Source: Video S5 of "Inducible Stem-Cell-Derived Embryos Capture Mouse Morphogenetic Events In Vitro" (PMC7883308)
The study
The authors mix three mouse cell types in microwells: wild-type embryonic stem (ES) cells, trophoblast stem (TS) cells, and ES cells given doxycycline for 6 h to switch on Gata4 transiently. The resulting aggregates are called iETX embryos. They have an ES compartment, modelling the epiblast, next to a TS compartment, modelling the extra-embryonic ectoderm, both enclosed by a visceral-endoderm-like outer layer. The authors ask how closely these follow natural development.

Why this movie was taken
To follow one iETX embryo live from day 4 of culture. ES cells carry membrane CAG-GFP; TS cells are unlabelled. The outer layer comes from the Gata4-induced cells, which also carry CAG-GFP but downregulate it after doxycycline. Left panel: transmitted light; middle: GFP in gray; right: merge, GFP in green. Confocal, one frame every 20 min; the printed clock starts at 0 and ends at 23 h. Scale bar 30 µm.

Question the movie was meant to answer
How do the shape, position and arrangement of cells in the GFP-labelled compartment change over about a day, if at all, and where?

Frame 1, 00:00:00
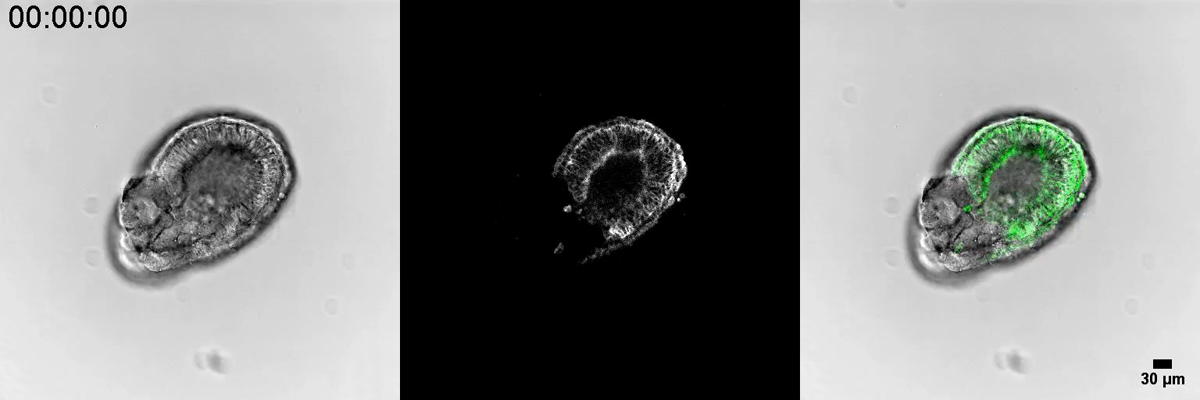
The ES-derived cells have built an epiblast-like epithelium: a cup of tall, radially aligned cells around one large lumen. Membrane GFP outlines their long lateral borders and is strong along the inner rim, where their apical surfaces should face the cavity. This looks like the pseudostratified organisation of the natural epiblast, in which nuclei shuttle between the two surfaces as cells divide. The unlabelled mass at the cup's open end is presumably the TS compartment, and the thin rim outside the cup fits the visceral-endoderm-like layer, dim because its GFP is downregulated.

In the mouse embryo, BMP from extra-embryonic ectoderm helps sustain Nodal and Wnt signalling in the epiblast, while anterior visceral endoderm secretes inhibitors that confine it to the posterior side. There, epiblast cells undergo epithelial-mesenchymal transition and migrate out between epiblast and endoderm. The movie tests whether this model's epithelium stays intact or loosens, and whether any change is local.

At the start, the cup is well ordered along most of its arc. One flank is less regular, with brighter, crowded GFP cells near the TS boundary and a thin labelled strand running alongside the TS compartment. That could be an early asymmetry, or simply an oblique optical section; a single frame cannot separate them.

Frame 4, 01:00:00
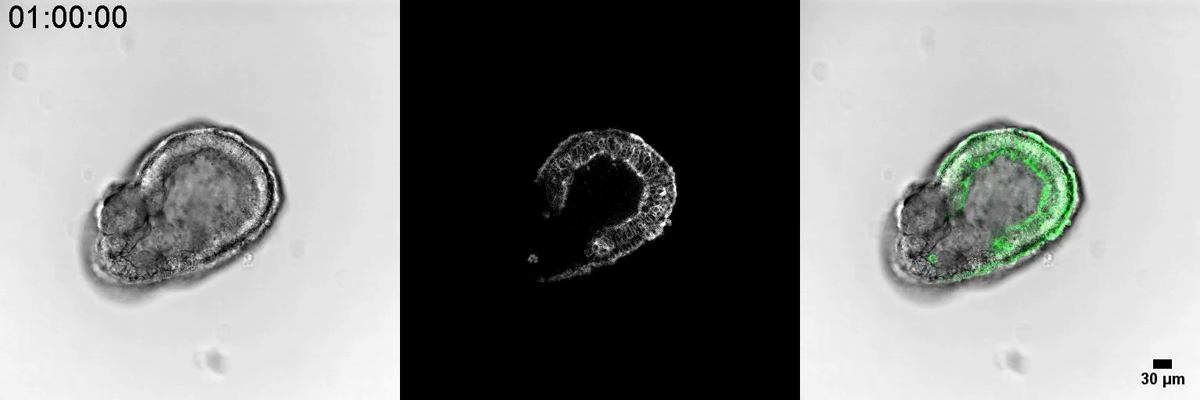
The epiblast-like epithelium stays intact over this hour, with tall cells still spanning the wall from its outer surface to the GFP-rich apical rim. Most of the apparent change falls in the first 20 min, when cup and TS compartment alter together, so it is probably a shift in tilt or focus. The cavity now looks wider and open toward the TS side; fluid accumulation could contribute, but one optical plane cannot show that.

The two flanks remain unequal. One ends in a compact edge at the TS boundary. The other keeps a group of GFP-bright cells at its tip throughout: it dims after the first frame, then resolves as a cluster of rounded outlines by 01:00. Its staying in one place points to a lasting local group, while its changing brightness shows how much the section angle matters. Dividing cells, an obliquely cut rim or early local loosening could all look like this; EMT is not demonstrated.

The thin GFP strand beside the TS compartment persists too, but it runs on from the outer edge of the cup and not from the epithelium. It is therefore probably visceral-endoderm-like cells with residual GFP, and says little about asymmetry in the epiblast.

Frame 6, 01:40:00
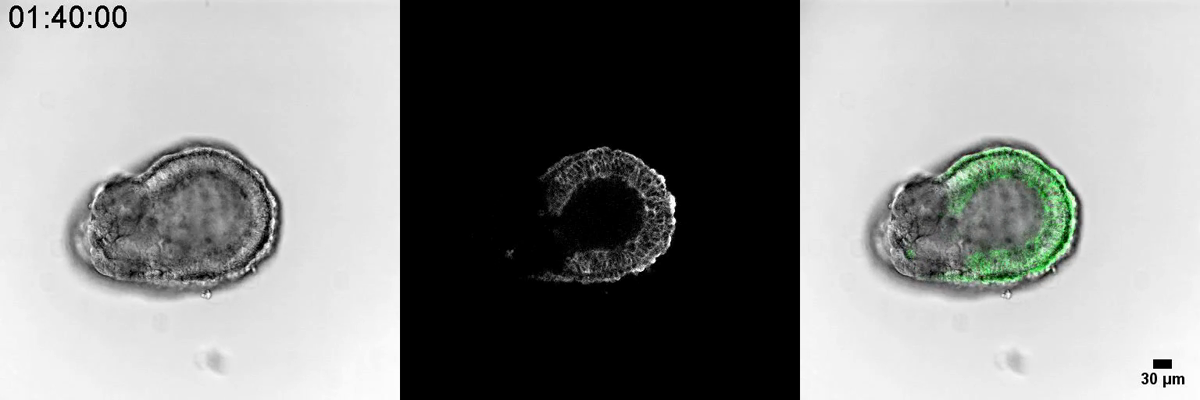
The epiblast-like epithelium holds its architecture while the whole structure turns by about 20° in the dish. Cup, TS compartment and outer layer swing together, roughly half of the turn in each 20-min step, and a small isolated GFP-positive patch in the TS region travels with them. That is passive rotation, not cell migration.

Tall cells still span the wall around the lumen, so no broad loss of epithelial order is visible. The GFP-bright group at the TS end of the strand-side flank dims, and its rounded outlines are harder to resolve by 01:40, but it stays in place. A change in section angle explains this better than cells leaving or reordering in 40 min. The thin strand outside it continues the outer layer alongside the TS compartment.

The apical GFP rim looks less sharp and the outer edge brighter away from the TS side. With the structure turning, this may reflect a new section angle, so it is not evidence of lost polarity.

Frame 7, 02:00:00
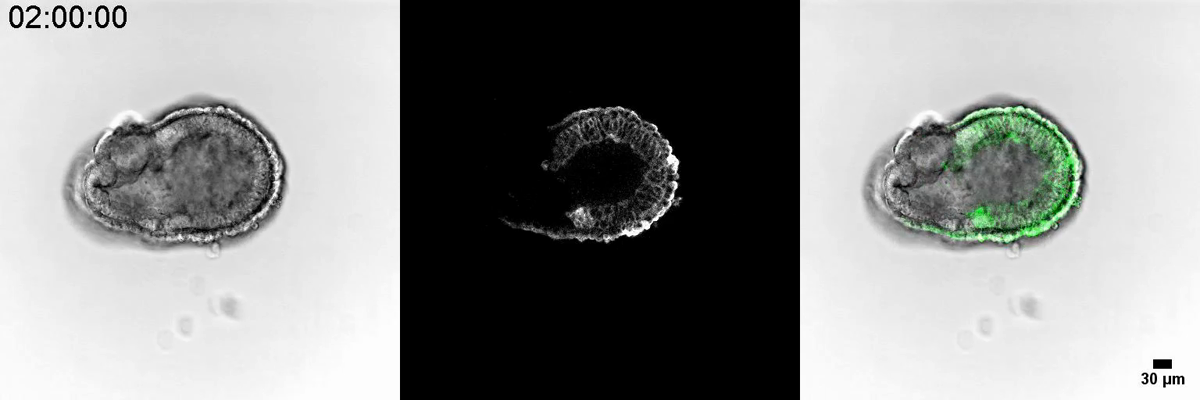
The epiblast-like epithelium keeps its columnar order, and the outer layer is now easier to tell apart from it. The structure has shifted and is cut in a new plane: TS lobes and the cleft between them sharpen, while the isolated GFP patch drops out of view. Twenty minutes is too short for such a coordinated change to be remodelling.

In this plane, the thin GFP strand beside the TS compartment runs without a break into the bumpy, GFP-bright outer edge of the cup, and a fainter line extends past the opposite flank too. This fits a visceral-endoderm-like layer with residual GFP continuing over the TS compartment.

The cell group at the TS end of the strand-side flank is bright again, about twice as bright as the rest of the wall. It sits where rounded cells were seen before, so the new plane has probably cut through the same cells more squarely. Its membranes are packed closely and no cells are visibly leaving, so it could be a high-GFP clone, dividing cells, the obliquely cut rim of the cup, or local disorder.

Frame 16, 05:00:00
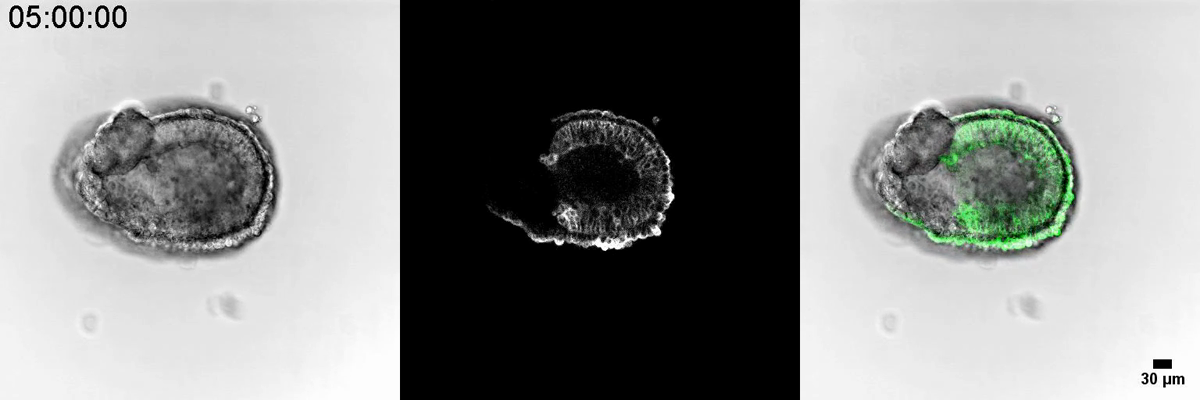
The epiblast-like epithelium stays columnar over these 3 h apart from a small group at one tip. At the TS end of the strand-side flank, GFP-bright cells hold their place throughout and their outlines look looser by 05:00, but they occupy only the last 30–40 µm or so of the wall. Mitotic rounding usually lasts under an hour, so one round of division cannot explain the group. Because bright cells have marked this tip since the first frame, a high-GFP clone or the curled, obliquely cut rim of the cup is as likely as a local loss of order.

The opposite flank stays columnar almost to its tip, where only a few rounded cells curl against the TS lobe. Cells at both tips touch the TS compartment, the expected source of BMP, but no signalling is visible here. No cells clearly spread between the epithelium and the outer layer, so EMT is not supported.

The outer layer now stands apart as a thin sheet over the columnar flank, so the two tissues can be followed separately.

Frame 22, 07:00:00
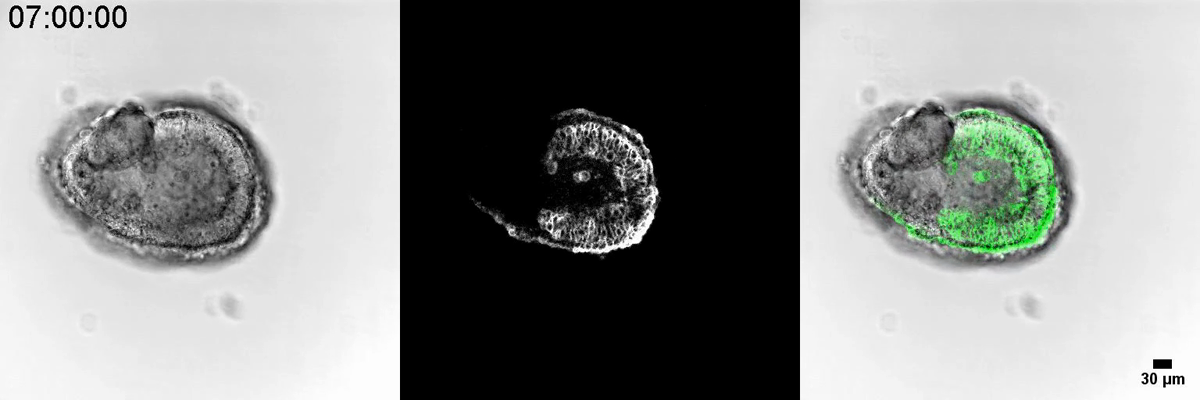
The epiblast-like epithelium stays continuous, and no GFP-positive cells visibly move out between it and the outer layer. From about 05:40, cells round most of the cup resolve more sharply and its inner margin looks thicker and more ragged. Because this spread within one or two frames, a deeper or more oblique section is the likeliest main cause. Some rounded outlines along the lumen could be dividing cells: nuclei in the mouse epiblast move to the apical side and divide there [PMC3704669].

On the strand-side flank, rounded, dark-centred cells show clearly at the tip around 05:20–06:20. By 07:00 much of that wall shows radial, elongated outlines, with crowding mainly near the TS boundary. Packed or dividing cells at the cup's rim fit this, and nothing here points to EMT.

A small, two-lobed GFP-positive body appears in the lumen at 05:40 and stays there. It is probably two or a few cells shed from the epithelium, perhaps dying, that came into view with the new plane; no cell is seen leaving to form it.

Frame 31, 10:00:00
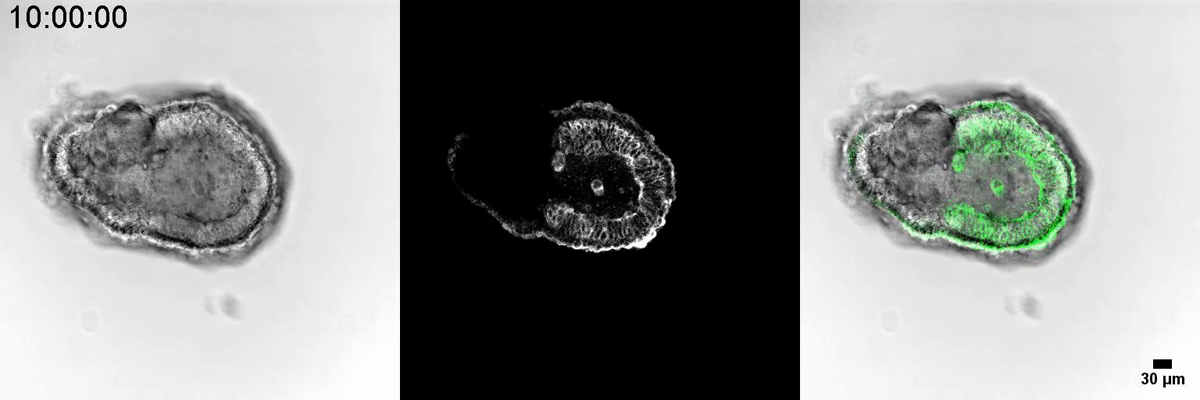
The epiblast-like compartment keeps its epithelial organisation, and by 10:00 tall radial cells line both flanks and meet the lumen along a smoother, GFP-rich apical rim, clearest at the far wall. On the strand-side flank, only the tip at the TS boundary keeps a small curl of rounded cells. A few rounded cells also remain curled at the opposite tip, against the TS lobe. Both groups sit where the epithelium folds against the TS compartment, and neither spreads.

The GFP strand now continues as a thin sheet around the far end of the TS compartment. Its distal arc shows faintly by 08:00, before the gap fills in, so this is not a front of migrating cells. It is probably visceral-endoderm-like cells with residual GFP coming into the plane, which supports the 02:00 reading.

The luminal body stays isolated and two-lobed, making shed cells likelier than a wall fold. From about 08:00 the cup starts to lengthen, by roughly 20 µm between TS boundary and far wall; growth or lumen expansion could drive this, but so could the plane.

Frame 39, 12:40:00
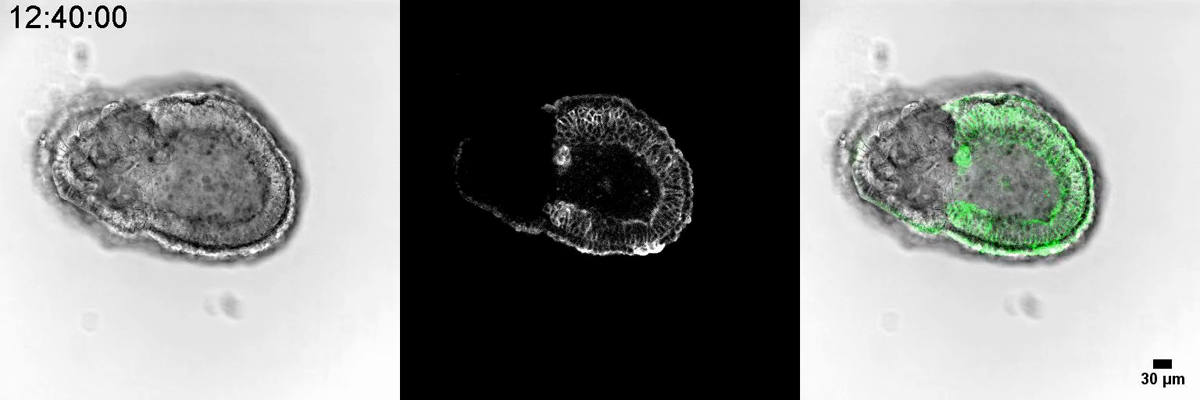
The epiblast-like compartment is enlarging while staying epithelial. Its far wall moves steadily away from the TS boundary, lengthening the cup by roughly 30 µm, whereas the boundary itself barely moves. The gradual pace makes real growth likelier than a jump in section plane; proliferation of the wall and fluid entering the lumen are plausible drivers, though slow tilt could add to it.

Tall cells still span most of the wall. On the flank opposite the GFP strand, cells near the TS end begin to look shorter and more polygonal on the basal side at 12:20–12:40, while a clear gap still separates them from the outer layer. This could be crowding or an oblique cut, and is too brief to call a loss of order. The luminal rim becomes less continuous, but this varies with the plane and does not establish loss of apical polarity.

Rounded cells persist at both tips, against the TS compartment: a compact knot on the opposite flank, too long-lived for one mitosis, and a curl at the strand-side tip. Neither group visibly spreads beneath the outer layer, so EMT remains unproven. The luminal body fades and is nearly gone by 12:40, consistent with dying shed cells breaking down or drifting out of plane.

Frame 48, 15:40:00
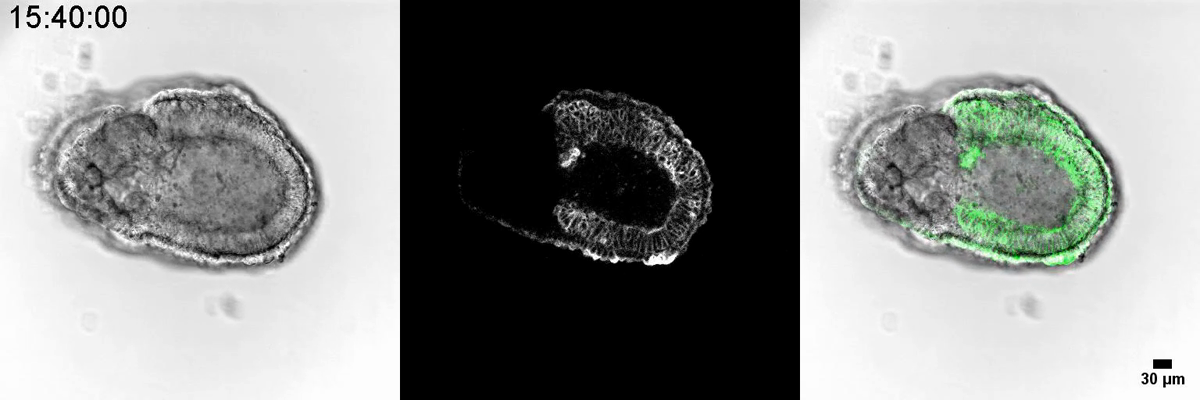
The epiblast-like epithelium now loses columnar order at one site: the TS end of the flank opposite the GFP strand. At 13:20 its cells there are mostly radial. By 14:20–15:00 rounded, polygonal outlines are stacked several deep on its basal side, bulging into the gap beneath the outer layer, and they remain at 15:40. In transmitted light a dark, granular basal band appears at the same place. The wall thickens there, while the strand-side flank keeps its single layer of tall cells.

This pile is basal, one-sided, close to the TS compartment and lasts for over an hour. In the mouse embryo, epiblast cells leaving at the streak round up basally as they undergo EMT [PMC6450669], so an EMT-like change is a good candidate. Crowding after division or a buckled, obliquely cut wall could also stack outlines, and no single cell is followed out. A second bright, rounded group farther along this flank shows at 14:20–15:20 and is less distinct by 15:40. The luminal knot stays compact and apical, so it is a separate feature, probably shed or trapped cells.

The cup lengthens by about another 20 µm, as its far wall advances some 30 µm and the TS boundary shifts the same way. From about 14:00 a clear space widens between the TS lobes, perhaps a fluid-filled cavity, or a gap coming into the plane.

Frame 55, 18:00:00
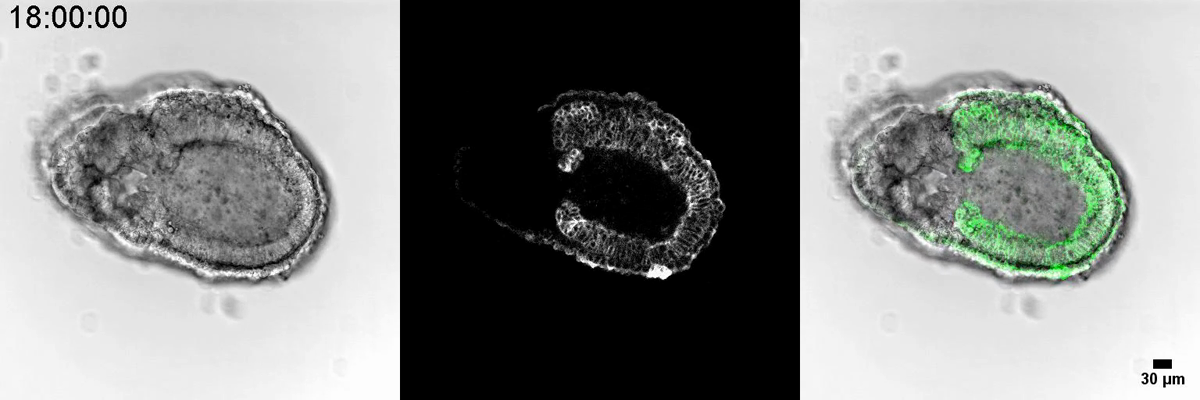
The loss of columnar order on the flank opposite the GFP strand spreads from its TS end along the basal side toward the far wall. From 16:00 rounded outlines lie under the outer layer farther along the flank, and a dark granular band in transmitted light lengthens with them. At 17:20 a group of bright rounded cells stands out where this flank begins to curve toward the far wall, about 200 µm from the TS end, and is still there at 18:00. On the luminal side, cells stay radial along a GFP-rich rim.

Basal position, persistence and spread away from the TS compartment fit EMT-like cells collecting between epithelium and outer layer, as beside a primitive streak. No labelled cell is clearly followed between the layers, so an oblique cut of crowded cells remains possible.

The rest of the cup argues against general breakdown: radial cells still line the far wall and the strand-side flank, with rounding only at its tip. A small round cell lies just inside the lumen beside the strand-side flank from 16:00 to 17:00 and is gone by 17:20. By 17:00 it stands clear of the wall, so it was probably shed apically and then drifted off or broke down.

The far wall advances roughly another 20 µm, partly through slight rotation.

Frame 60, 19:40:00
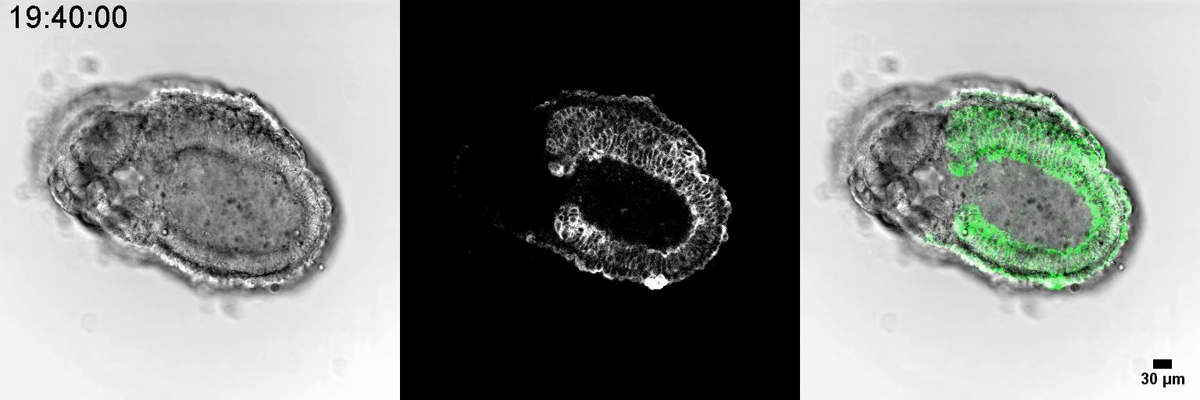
The epiblast-like epithelium shows two kinds of organisation within one wall, on the flank opposite the GFP strand. On its luminal side, radial cells still line an apical GFP-rich rim. On its basal side, crowded, rounded outlines lie under the outer layer, and the bright group toward the far wall persists from 18:20 to 19:40. A notch deepens just ahead of it, so the thick flank ends in a shoulder under a bulging outer layer. The bright group lies some 30 µm farther from the TS end than at 18:00, while the cup itself lengthens by about 20 µm, so much of this is carriage by growth.

Basal, one-sided and lasting for hours, this fits EMT-like cells gathering between the epithelium and outer layer, as in a primitive streak. Still, I cannot follow any one cell out, and buckling or oblique cutting could stack outlines too. At 19:20 GFP rises across the whole cup at once, which points to a change of plane, so cell detail before and after is not strictly comparable.

The strand-side flank and far wall stay mostly columnar. Round, dark-centred cells on the strand-side flank stand out from 19:20 and some are probably dividing. The luminal knot now abuts the opposite flank's tip, so it may be part of it.

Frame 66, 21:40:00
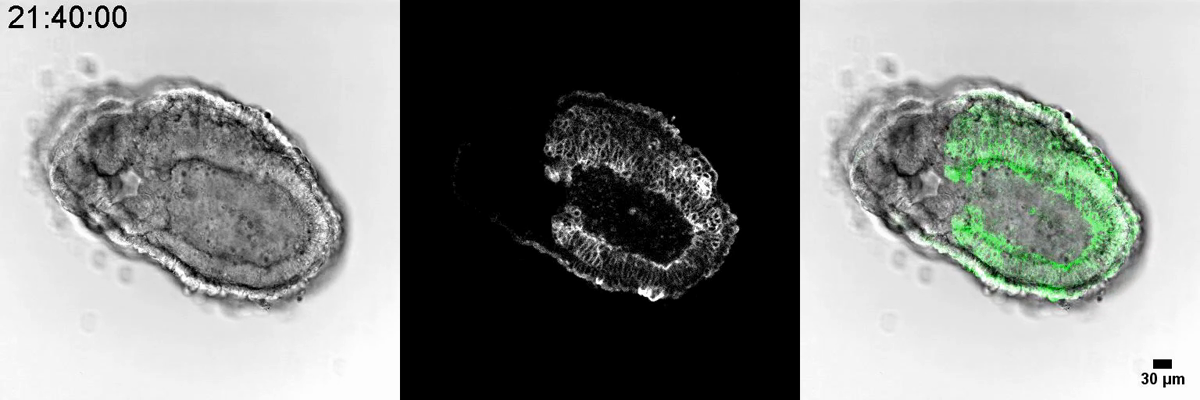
The flank opposite the GFP strand is now clearly two-layered: an apical row of radial cells borders the lumen, and rounded, loosely arranged cells pile up basally, up to the outer layer. At its leading shoulder, the rounded group broadens quickly between 19:40 and 20:20, then lies as a compact bright cluster against the bulging outer layer until 21:40. It ends about 25 µm farther from the TS end, while the cup lengthens by only about 15 µm, so a small real advance is possible. The notch ahead of it deepens until about 20:40 and then becomes shallower, and more rounded outlines appear just beyond it.

This strengthens the EMT reading. In the mouse embryo the streak extends from proximal to distal, and mesoderm spreads between epiblast and visceral endoderm [PMC6450669]; this basal mass probably does likewise. I still cannot trace a single cell leaving the epithelium, and GFP membranes do not report cell identity; folding or a tilting section could add to the effect.

The thick flank also pushes inward, and the lumen looks somewhat narrower than at 19:00. The strand-side flank remains thin and columnar, with rounded cells only at its tip, so the change is local.

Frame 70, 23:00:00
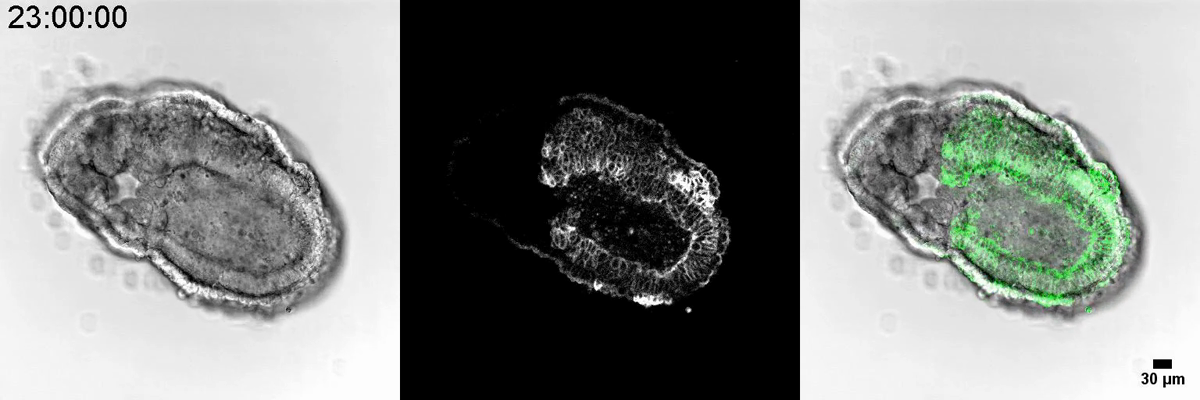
The flank opposite the GFP strand ends the movie as a thick, multilayered region. Its ES-derived wall measures roughly 90 µm mid-flank, against about 55 µm on the strand side. Rounded cells fill its basal side beneath a continuous outer layer, while many cells near the lumen still stand radially. At its leading shoulder, the GFP-bright cluster grows from a few strongly labelled cells to a densely packed group, mostly by 22:20, then holds. Cells gathering there would fit EMT-like accumulation, but bright cells entering the plane, or a high-GFP clone, could look the same; neither brightness nor this marker shows mesenchymal identity.

The cluster no longer advances toward the far wall, where cells become more clearly radial by 23:00. The rounded outlines just ahead of it at 21:40 were therefore probably dividing or obliquely cut cells, not a migrating front. The cup has also stopped lengthening, and the lumen is narrower beside the thick flank, so tissue is now being added to the wall more than to the cavity; slight tilt may contribute.

The strand-side flank stays columnar except at its tip. Across the day, an enlarging epithelial cup has lost order lastingly on one side, resembling primitive-streak-like EMT, though no individual cell exit was traced.

